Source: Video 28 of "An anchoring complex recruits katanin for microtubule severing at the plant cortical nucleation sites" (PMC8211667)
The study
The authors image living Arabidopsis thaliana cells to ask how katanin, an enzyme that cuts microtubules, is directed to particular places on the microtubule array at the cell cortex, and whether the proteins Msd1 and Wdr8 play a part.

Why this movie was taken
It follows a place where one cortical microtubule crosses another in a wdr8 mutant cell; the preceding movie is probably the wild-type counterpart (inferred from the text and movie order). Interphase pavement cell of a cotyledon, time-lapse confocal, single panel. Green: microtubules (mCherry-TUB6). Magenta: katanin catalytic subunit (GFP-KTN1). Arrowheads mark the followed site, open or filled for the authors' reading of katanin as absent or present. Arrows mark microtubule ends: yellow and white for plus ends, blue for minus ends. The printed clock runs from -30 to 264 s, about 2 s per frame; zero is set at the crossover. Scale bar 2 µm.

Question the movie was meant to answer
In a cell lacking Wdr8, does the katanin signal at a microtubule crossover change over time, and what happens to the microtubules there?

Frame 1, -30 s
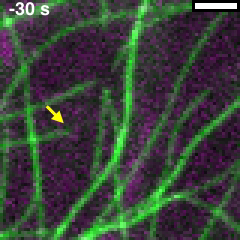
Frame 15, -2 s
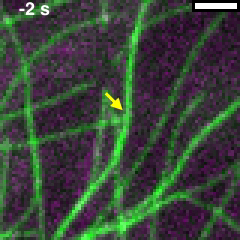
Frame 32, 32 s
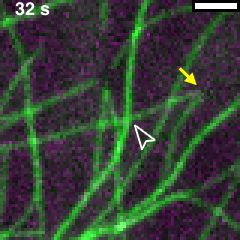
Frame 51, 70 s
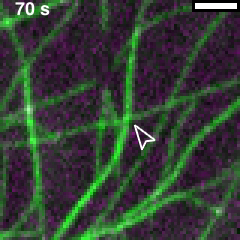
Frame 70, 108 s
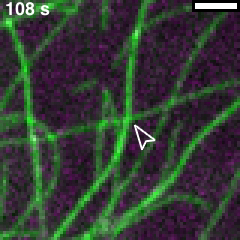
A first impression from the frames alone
Stationary, closely grouped microtubule ends that are never released in this wdr8 cell. Seen: the far end of the microtubule cut at the left bundle stays in nearly the same place from -30 s to the last frames, although its other end is cut, shrinks and regrows. About half a micrometre away, the two thin microtubules of the inverted V share an apex that also stays put until they are lost around 178-184 s. No clear mother microtubule runs through the group. Because the opposite ends are dynamic, these are probably minus ends. Known: in Arabidopsis, Msd1-Wdr8 is needed to bring katanin to nucleation sites, where it releases daughters. Inference: the group may be one nucleation or anchoring focus whose products cannot be released without Wdr8, so the defect would be visible beside the normal-looking crossover cut. The katanin-made minus end in the same cell erodes at about 1 µm/min, a useful contrast. The notes call the remnant's end anchored but do not treat the group as a shared site.

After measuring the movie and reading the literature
Microtubule ends that stay put for minutes
In one plant cell lacking Wdr8, two neighbouring sites keep microtubule ends fixed for minutes while the opposite ends of two of the microtubules shrink and regrow, but similar fixed ends appear in one wild-type and one ktn1 movie, so nothing here can be credited to the mutation.

First, what could not be tested. The claim needs a nucleation marker at the ends, the nucleation events themselves, and counts by genotype. This movie has no such marker, starts after the microtubules formed, and shows one cell. The one wild-type comparison that bears on it came out against a Wdr8 effect.

What is seen. In this wdr8 cell, a thin microtubule crossing the left bundle has a far end that stays within 0.03 µm (SD) up to frame 110, with a slope of 0.012 +/- 0.006 µm/min; later fits are noisier and end 0.1-0.2 µm short. Its other end shrinks after frame 66 and regrows at about 5 µm/min. About 0.6 µm away the apex of an inverted V stays within 0.07 µm until frame 104, and the steep arm's lower end also shrinks and regrows. So the fixed ends of 2 of the 3 microtubules behave as minus ends; for the third this is inferred. The single katanin-made minus end followed here erodes at about 0.6-1 µm/min. Drift is under one pixel.

What it means. The shared-focus idea is not supported: the two spots are resolved, and two microtubules at one apex is what an ordinary branch gives. KTN1 at both spots is at lattice level, which fits the paper's wdr8 result but says little for sites not known to be nucleation sites. The V is lost after KTN1 gathers where its branch arm crosses the followed microtubule; no release is seen first. Loss by shrinkage is already the usual fate in wdr8, 80.2%.

Other movies. Comparable ends without visible mother appear in 2 of 5 movies opened. In wild-type Movie 12 an end stays put by eye for about 140 s while its opposite end shrinks and regrows. In ktn1 Movie 21 an end carries MZT1 for about 1,195 s. The second favours a gamma-tubulin cap. The first cuts both ways: it shows that fixed ends do not require loss of Wdr8, yet no MZT1 spot is evident there, so another holding factor such as SPIRAL2 remains open. The other wdr8 movie opened gave no clean repeat (0 of 1).

Place in the literature. The paper (Fig. 2, 4, 6) reports longer-lived nucleation sites and slower, very variable release in wdr8 (157.7 +/- 171.3 s), so one end lasting 294 s is within expectation. What is left is one motherless end held without Wdr8, n = 1. I rate it real but ordinary, a new case of a known kind.

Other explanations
1. Minus ends held by another factor, e.g. SPIRAL2, or by a cortical link, after an earlier release. For: SPIRAL2 is reported to limit minus-end dynamics (abstracts); no evident MZT1 at the wild-type Movie 12 end. Against: the one new minus end followed here erodes. About 25%.
2. The reader's full reading: one shared focus whose products cannot be released without Wdr8. For: no KTN1 above lattice; release slower in wdr8, 157.7 vs 63.8 s. Against: two resolved sites; a fixed end in wild type (1 of 3 wild-type movies, by eye); the paper finds that loss of Wdr8 loosens the anchoring. About 7%. A smaller contribution of delayed release is possible and untested.
3. Polymers leaving the focal plane: sharp tip over most of the movie speaks against it, later haze for it. About 10%.
4. Plus ends in a long pause: about 3%.
Drift is excluded.

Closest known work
Nearest, PMC8211667 (opened): same mutant and cell type; nucleated complexes stay longer and daughters are released later in wdr8. Differs: its events have a visible mother and a marker. What is left as new: one motherless end held for about 294 s in a wdr8 cell.
PMC10095862 (opened, passages): review of the same model; cites Nakamura 2010 for gamma-tubulin complexes staying at unreleased sites in katanin mutants.
PMC4203123 (opened, passages): de-novo nucleation away from microtubules, 4.4% in solvent-treated wild type; a known motherless origin, no end lifetimes in the passages read.
PMC10756542 (abstract only): SPIRAL2 limits dynamics of new minus ends.
PMC5839793 and PMC5860991: tried, not available, so a published pause time of free minus ends could not be checked.

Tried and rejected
Drift as cause: under 1 px. KTN1 build-up at the fixed ends: none above lattice, while the same measure finds it at the branch crossing. Free-width end fits: unstable, replaced by fixed width. Movie 15's V as a repeat: rejected, tail past the apex. Movie 27's stub as a wild-type minus end: polarity unclear, not counted. Not run: counts of fixed ends by genotype, a measured track and MZT1 trace for the Movie 12 end, and a search before frame 1 for a mother.

